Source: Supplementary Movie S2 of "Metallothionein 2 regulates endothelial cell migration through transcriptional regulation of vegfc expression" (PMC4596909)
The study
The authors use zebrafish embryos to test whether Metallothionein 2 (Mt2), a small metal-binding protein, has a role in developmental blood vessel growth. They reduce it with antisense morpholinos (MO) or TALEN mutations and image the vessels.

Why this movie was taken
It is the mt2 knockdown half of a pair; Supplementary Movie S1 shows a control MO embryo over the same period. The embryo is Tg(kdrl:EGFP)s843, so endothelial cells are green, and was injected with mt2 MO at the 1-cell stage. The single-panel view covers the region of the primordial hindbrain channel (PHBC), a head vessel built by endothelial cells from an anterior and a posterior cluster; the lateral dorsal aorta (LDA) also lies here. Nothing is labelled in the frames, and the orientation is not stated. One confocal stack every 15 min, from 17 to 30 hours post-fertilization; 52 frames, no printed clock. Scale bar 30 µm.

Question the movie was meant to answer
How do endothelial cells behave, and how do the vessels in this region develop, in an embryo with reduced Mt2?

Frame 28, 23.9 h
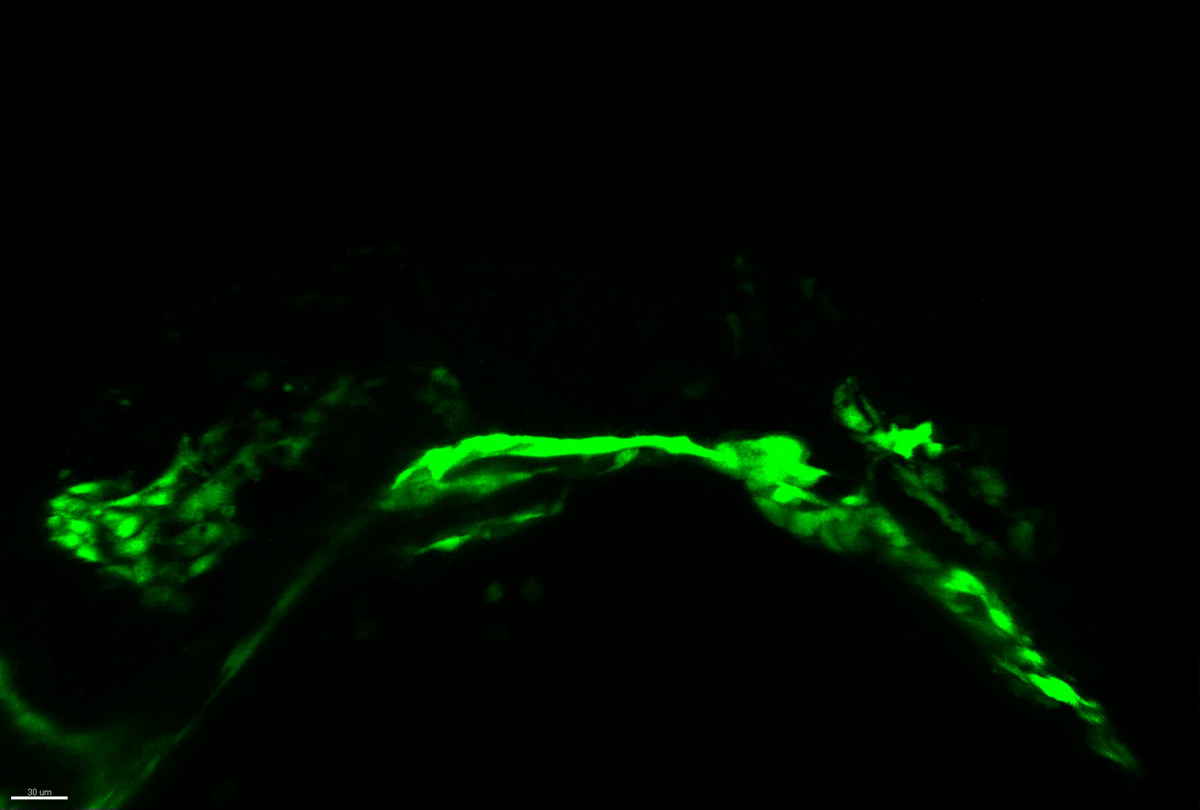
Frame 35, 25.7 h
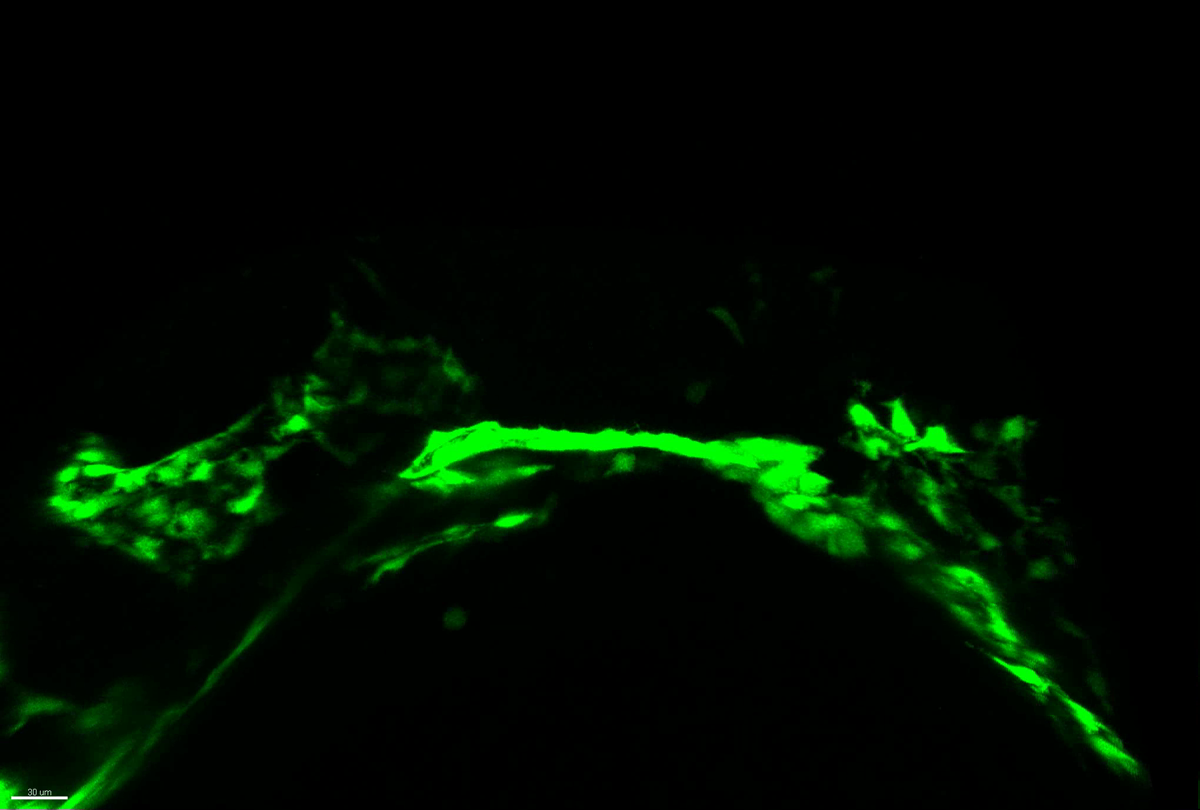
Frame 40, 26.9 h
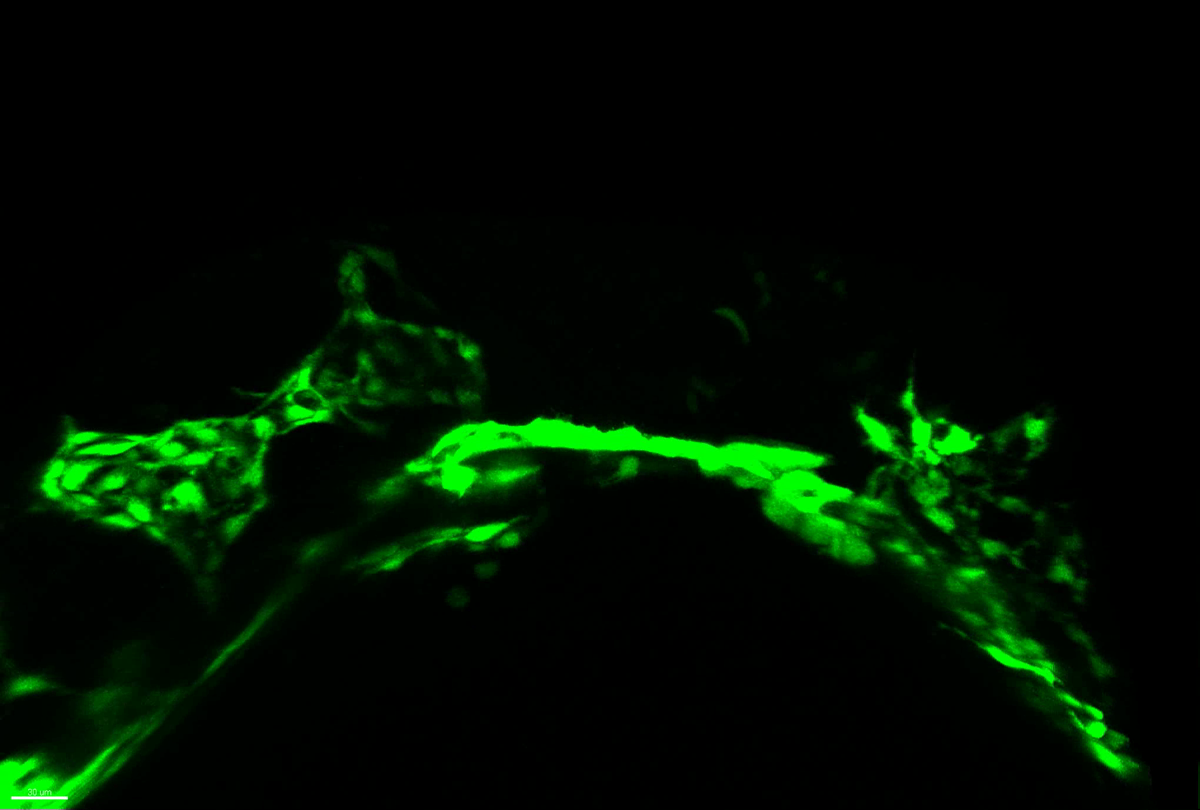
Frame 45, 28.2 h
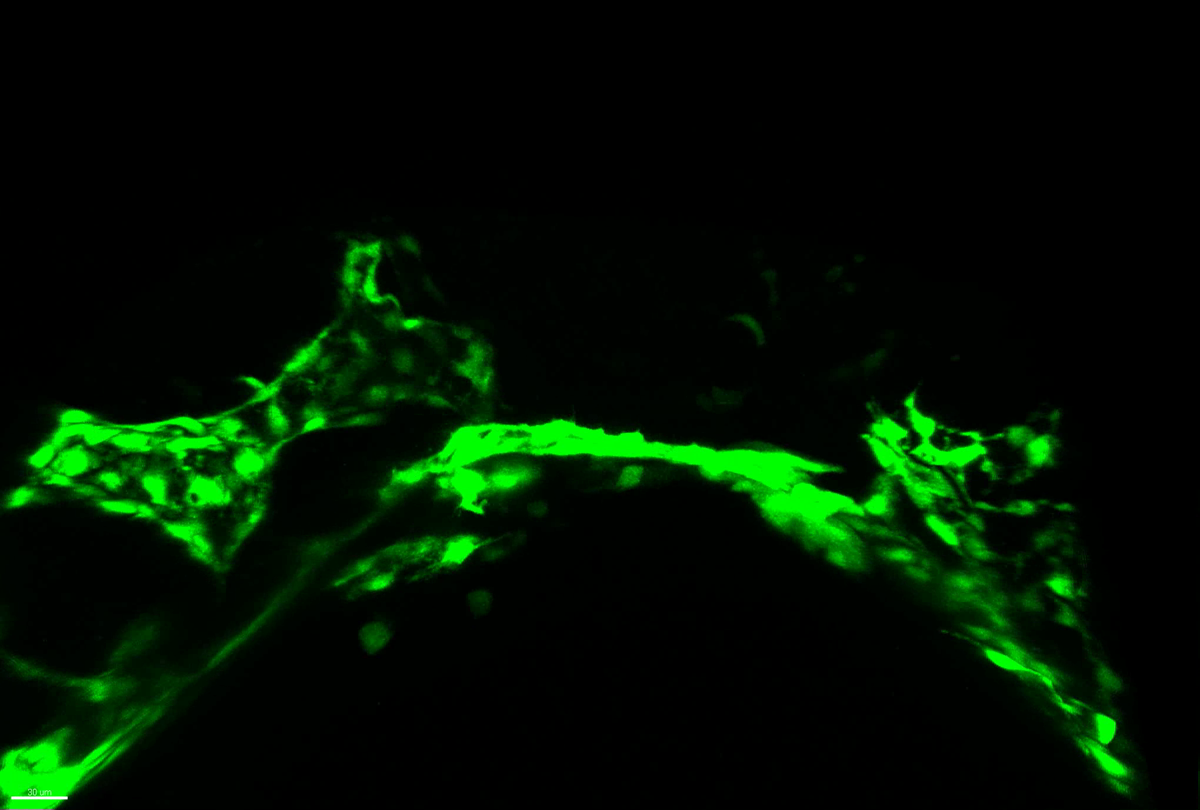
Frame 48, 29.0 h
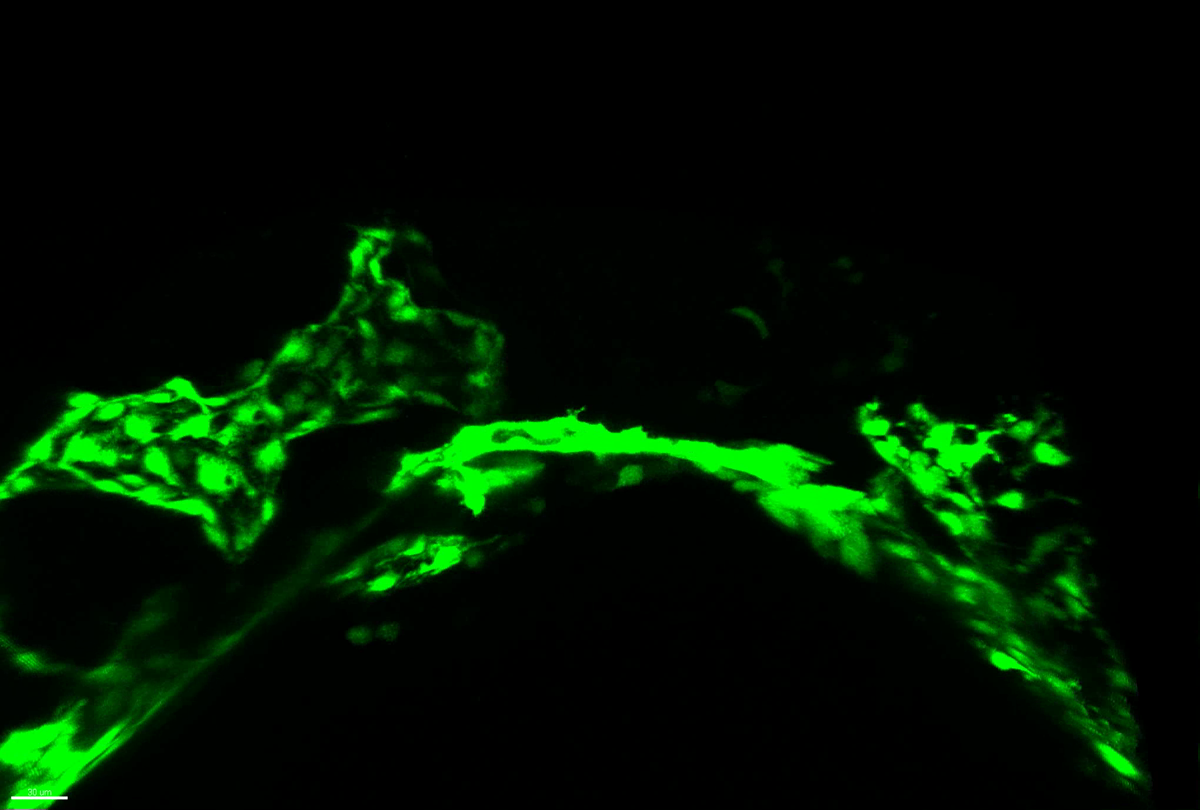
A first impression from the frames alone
Anterior cells keep sprouting in one direction while the PHBC front almost stalls. Frames: after about 25.4 h the stalk lengthens by several tens of micrometres, becomes bright and two-walled, and is still growing at 30 h. Over the same hours the front facing the PHBC route stays blunt and gains only about 20 µm. The same cell group therefore has working protrusion and collective extension, and what it lacks is extension along the hindbrain. Inference: low Mt2 may affect a local guidance cue, matrix or adhesion along this route, or cells may be diverted into the stalk, rather than motility being lost in general. One embryo cannot separate these.

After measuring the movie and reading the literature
Late normal head-vein branch, not diverted sprouting
In one fish embryo with reduced Mt2, head-vein cells that fail to extend along the hindbrain still build, hours late, an upright branch that the control embryo also has; it grows fast for about an hour and a half, and after that much of its rise follows growth of the head.

The reader saw an anterior sheet of vein cells whose front stalls along the hindbrain while an upright stalk keeps growing, and inferred that the cells can move but lack extension along one route. Two things count against this first. The control embryo has the same stalk, and the contrast does not last to 30 h.

The contrast is real for a short time. In the one knockdown movie, between frames 33 and 39 (about 25.0-26.5 h), the stalk tip gains 45-56 µm at all five thresholds, while the front gains 6-7 µm. The tip then meets a second strand near the head surface and stays at nearly constant depth. From frame 40 to 52 the tip rises 22-26 µm, but the head surface itself rises about 12-25 µm depending on where it is measured. The front advances 18-20 µm while five hindbrain spots move 9-12 µm the same way. Late tip and front movement are therefore similar and largely tissue growth.

The stalk fits a published dorsal branch that joins its partner at the midline; the name is my inference. Here it appears about 6 h after the control stalk, and the front about 3 h after the control front. So it is delayed but completed, while the PHBC is started and not completed. Cells were not tracked, so diversion is unlikely but not excluded.

The source paper already makes the main point: morphant cells are motile, directed PHBC migration fails, and cells stay in clusters with the total unchanged. Among its example panels with a broken PHBC, 5 of 6 from mt2-deficient embryos and 4 of 5 with reduced Vegfc signalling show a stalk. This supports a cue needed more by the PHBC than by the stalk, though chosen panels are not frequencies, and the movie alone tests no mechanism. Different Vegf needs of neighbouring brain veins are known at later stages.

Only the relative timing is left as unreported in the text I read. It rests on one embryo per condition, and 3 of 4 mt2-deficient panels labelled 24 hpf already have a stalk, when this embryo has none. General delay in a severely affected embryo is therefore a live rival. Timing both branches in several embryos would decide.

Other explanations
1. Diversion of PHBC cells into the stalk (about 0.08). For: broad sheet and stalk base; more cells in clusters and ectopic sprouts in a subset; 1 of 6 panels (2e) shows disorganised sprouts. Against: the control has the stalk; the front had already slowed before the stalk appeared. Needed test, cell tracking, was not done.
2. General delay or ill health in a severely affected embryo, without route specificity (about 0.3). For: both structures late; head necrosis; 3 of 4 panels at 24 hpf have a stalk when this embryo does not; intersegmental and cardinal vessels are also defective. Against: the stalk reached the head roof by about 26.5-27.5 h while the PHBC had not recovered by 30 h; LDA on time.
3. Drift or tissue growth. Explains about half or more of both movements in frames 40-52; cannot explain 45-56 against 6-7 µm in frames 33-39.
4. Brightening. Shifts onsets, but the frame 33-39 gain holds at all five thresholds.
5. Too few cells. Paper: total PHBC plus cluster count unchanged, n = 20. Not counted in this movie.

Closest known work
PMC4596909 (opened; source, nearest): same dissociation of motility from directed PHBC migration, and stalks beside broken PHBCs in its panels. Left as new: only the relative timing of stalk and front, one embryo per condition.
PMC5405983 (opened, passages): normal development, a medial branch of the venous cluster climbs dorsally and joins its opposite at the midline (called ACeV). Differs: no perturbation; identity with this stalk is inferred.
PMC7840183 (opened, passages): vegfab;vegfc double mutants lose DLV and PCeV selectively, so neighbouring head veins differ in Vegf need. Differs: later stages, other vessels, no Mt2.
PMC10229134 (not opened; search summary): region-specific Vegfc/d and Vegfa needs.

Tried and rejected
Threshold tracking of the control PHBC front merged with other vessels and spots outside frames 14-17. Threshold-12 stalk tracking in a check followed the second strand. The stalk-only tracker of a check lost the stalk; a check replaced it. Head-surface detection at the highest threshold, and in control hindbrain strips, picked up vessels. The stalk as a knockdown-specific sprout was rejected by S1. Searches (titles and abstracts only) found no paper timing the dorsal stalk against the PHBC front after Mt2 or Vegfc loss. Not run: nuclear tracking (no nuclear label) and repeats in other knockdown movies (none exist).

